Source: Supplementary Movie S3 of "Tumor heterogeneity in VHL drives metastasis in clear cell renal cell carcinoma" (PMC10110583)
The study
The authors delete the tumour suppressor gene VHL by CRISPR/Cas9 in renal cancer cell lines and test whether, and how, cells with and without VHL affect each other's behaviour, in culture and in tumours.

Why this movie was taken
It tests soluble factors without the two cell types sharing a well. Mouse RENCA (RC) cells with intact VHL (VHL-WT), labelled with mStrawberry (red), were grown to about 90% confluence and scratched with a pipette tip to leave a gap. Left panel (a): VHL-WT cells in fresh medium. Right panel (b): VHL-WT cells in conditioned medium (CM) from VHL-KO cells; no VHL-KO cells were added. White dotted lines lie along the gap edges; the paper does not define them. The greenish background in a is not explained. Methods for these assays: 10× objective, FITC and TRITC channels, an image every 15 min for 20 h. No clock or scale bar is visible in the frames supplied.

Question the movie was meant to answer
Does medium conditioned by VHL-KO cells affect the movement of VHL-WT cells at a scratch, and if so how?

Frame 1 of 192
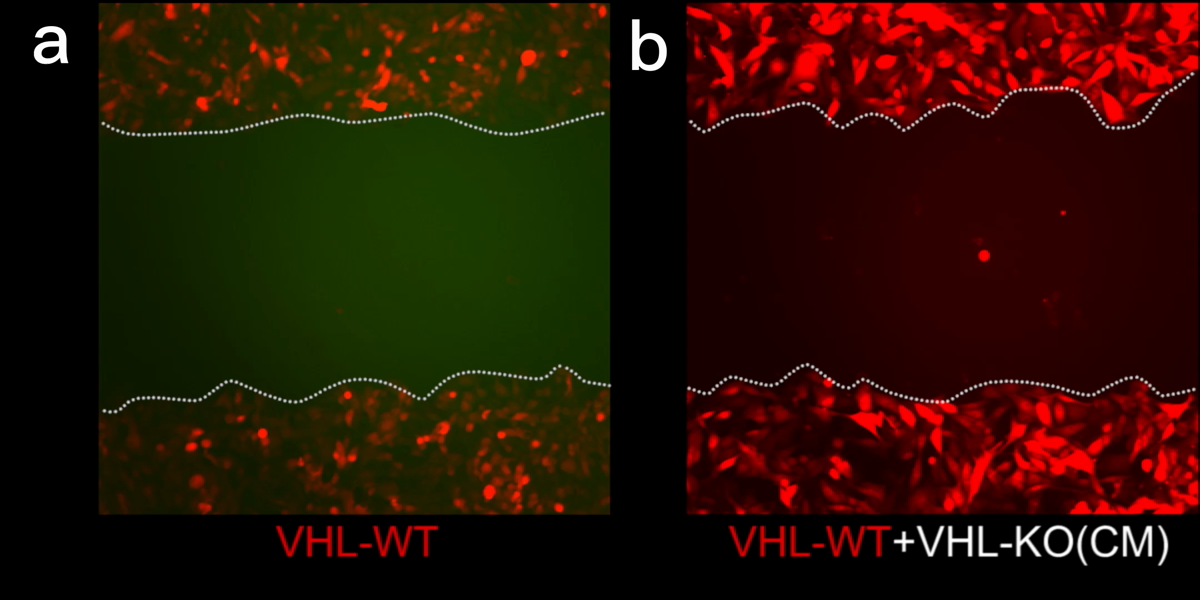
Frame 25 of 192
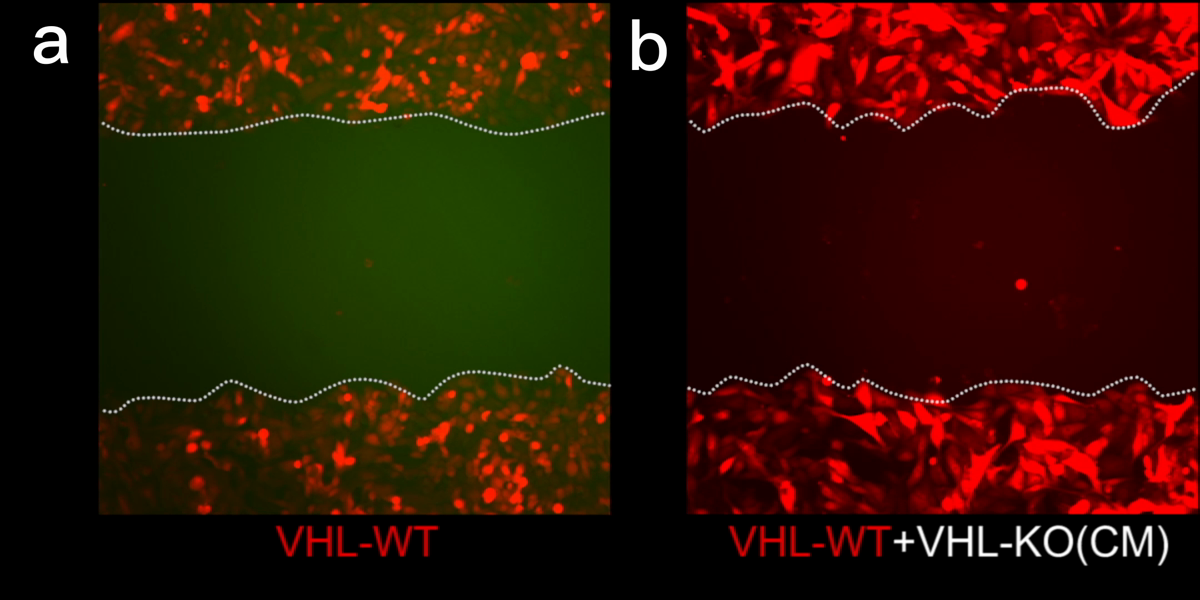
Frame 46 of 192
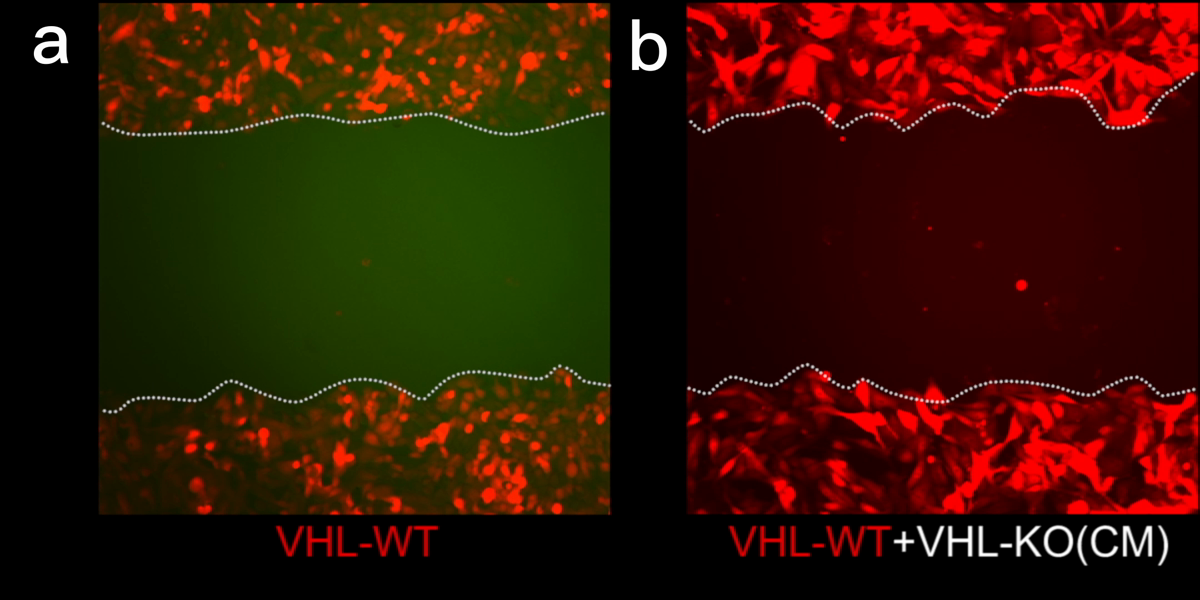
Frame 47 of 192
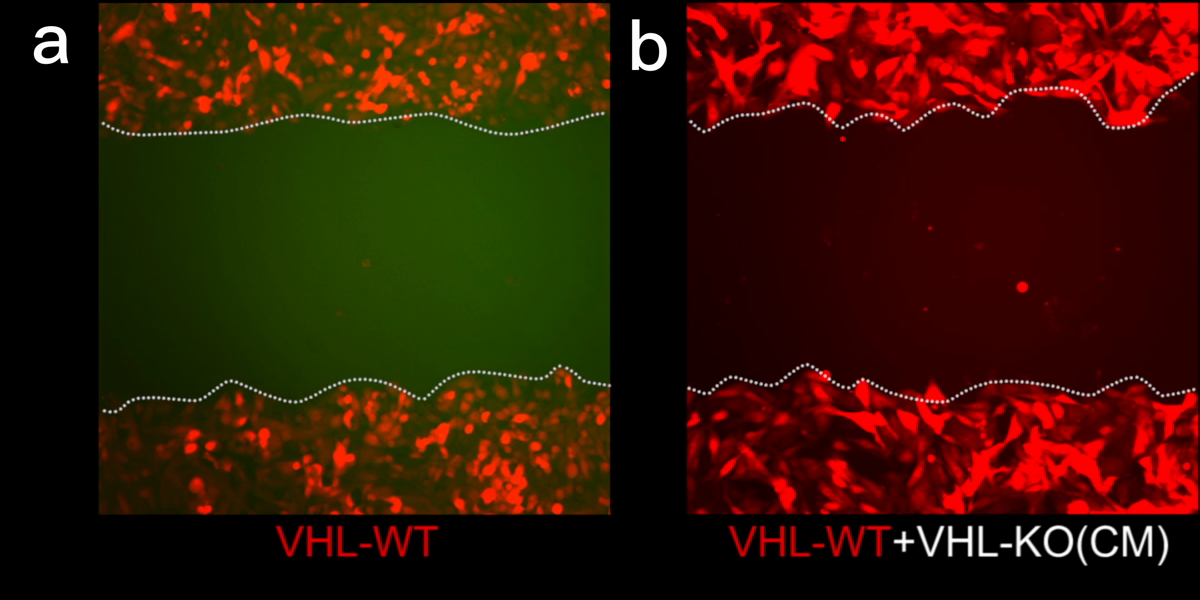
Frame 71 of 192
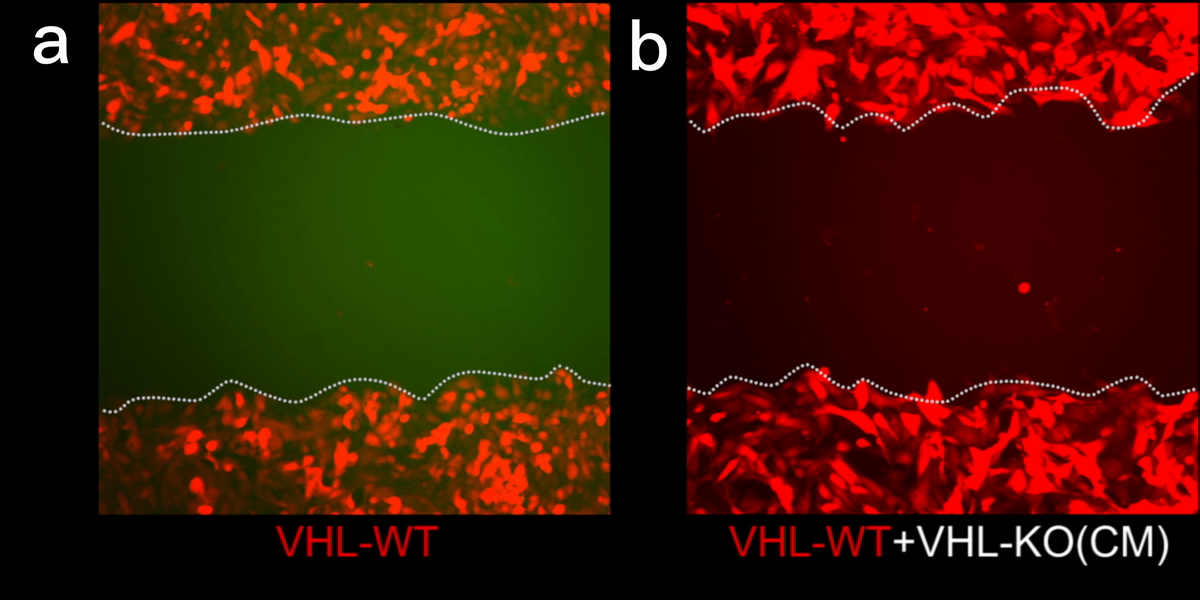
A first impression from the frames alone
Cells in fresh medium hardly change places for the whole recording, while cells in conditioned medium reshape and rearrange behind the edge. Seen: in a, the close-up of the lower sheet keeps nearly the same arrangement from start to end (same diagonal cell, same U-shaped group, same rounded cluster); cells mainly brighten and swell. In b, large recognisable cells, such as a triangular one behind the lower margin, lose their outline within the first third, and spindle cells keep changing shape and neighbours. The notes scored only the edges, but the larger difference may be a near-jammed versus a fluid sheet. Known: dense epithelial and tumour layers can jam, and soluble factors can unjam them. Inference: conditioned medium, or a pre-existing difference in cell state, may fluidise the whole layer, with edge advance a weak by-product. Poorer focus and dim spread cells in a could hide motion.

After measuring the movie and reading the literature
One scratched cell sheet frozen, the other rearranging
Far behind a scratch, kidney cancer cells in fresh medium kept almost the same places for 20 hours while those in medium from VHL-deleted cells kept moving, but this compares one field with one field, the still field is reused from another movie, and whether the medium is the cause is untested.

What is missing comes first: no independent fresh-medium well, no WT-conditioned medium, and no well imaged before and after the medium change. The cause is therefore untested.

What is seen is solid, but it is one field against one. Behind the scratch, VHL-WT cells in fresh medium brighten and swell yet keep their places, while those in VHL-KO-conditioned medium reshape and move. Both sheets and all 14 tiles of each field agree. The interior's correlation with itself 19 h later is 0.68/0.65 in a and 0.19/0.12 in b; 6-h displacement is 2.1 against 7.4 um. Tracked bright objects move 2.3 against 7.3 um in 5 h. The contrast holds in four strips at different depths, so it is not only an edge effect. It survives giving b the haze, contrast and blur of a, and motion injected into a is detected. Actual exchange of neighbours was not countable.

The other movies give mixed support for the medium. In 3 of 3 distinct fields, VHL-WT cells beside VHL-KO cells move about as much as b. With periostin deleted in the partner or blocked by antibody they are slower, but still over twice as mobile as a. With VHL/HIF1A-KO partners the arrangement is lost by 19 h, against a simple HIF1A-periostin account.

Two facts weigh against the medium. The still field is the one in Movie S1a (correlation 0.99), so it may not have been run beside b. And it is stiller than all six other distinct 20-h fields, so a, rather than b, may be the unusual one. The difference is also there in the first hour, and in the antibody field the green cells are fairly still too, as a whole-well state would give.

I put the medium and a pre-existing well difference at about 45% each. An unjamming transition is not shown, and edge against interior motion could not be compared, because edge rates in red panels depended on threshold.

The paper reports enhanced VHL-WT motility in conditioned medium and plots speed (Fig. 5e). I found nothing on the interior; the supplementary pictures could not be displayed. The nearest opened work beyond the source, PMC10743428, shows VHL-null exosomes raising migration later than 24 h. Fluidised sheets are known elsewhere (PMC13404738). What is left as new is a measurement within one movie. Imaging unscratched sheets of one batch before and after swapping fresh, WT-conditioned and KO-conditioned medium would decide it.

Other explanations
1. Pre-existing difference of well, batch, density, age or health, about 45%. For: n = 1 each; reused control; a is the slowest of all fields; present in the first hour; different look at frame 1; in S6b the green KO cells are rather still too (0.59/0.57), which suggests a whole-well state. Against: bright-blob number (158, 159) and texture scale (8.5, 8.9 um) are similar, but dim cells were not counted, so total density is untested; S6a is hazy yet mobile.
2. Generic effect of any spent or conditioned medium (included in the 45% for the medium). No WT-conditioned control shown. Untested.
3. Imaging artefact (focus, haze, saturation, background), under 5%. Tested and rejected as the main cause.
4. Division and growth pushing cells around in b, about 5-10% as the main cause. Bright blobs rose 158 to 185 in a and 159 to 170 in b, which speaks against more growth in b; divisions not countable.

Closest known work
Nearest opened: PMC10110583 (source), same cells, same motility claim, same movie; left as new is only the measurement of movement behind the edge, n = 1 field each.
PMC10743428 (opened, passages): exosomes from VHL(-) RENCA cells raise EMT markers and migration of VHL(+) cells by 42 h, no difference at 24 h; same direction, gap closure only, and its delay does not fit a difference in the first hour.
PMC8176408 (opened, passages): POSTN knockdown or overexpression changes migration of human RCC lines; no interior dynamics.
PMC13404738 (preprint, opened, passages): partial EMT and fluidisation in epicardial gap closure; same idea, other cells and treatments.
Search abstracts only: PMC9577106, PMC9371707, PMC12866692, PMC8919336, where compression, serum, EGF or smoke exposure make arrested layers move.

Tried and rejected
Rejected as main causes: focus, haze, blur, saturation, fixed background in a, insensitivity in a, edge-only motion.
Withdrawn: 'antibody and POSTN-KO fields are nearly as still as a'. Their 19-h correlations are similar (0.64/0.56, 0.72/0.72), but their 6-h displacement (4.9/5.2, 4.5/5.3 um) is over twice that of a (1.9/2.2). S5b is weakened further by background texture 13-22% of cell texture.
Not claimed: edge advance. A check gave 1.36 and 1.21 um/h per edge; a check showed that the red-panel result depends on threshold, with the same field giving about 0 to 12 um/h. So 'edge advance is a weak by-product' is untested. Only S1b was stable (13.5-14.4 um/h whole gap).
S7: all doses decorrelate, but its time base differs.

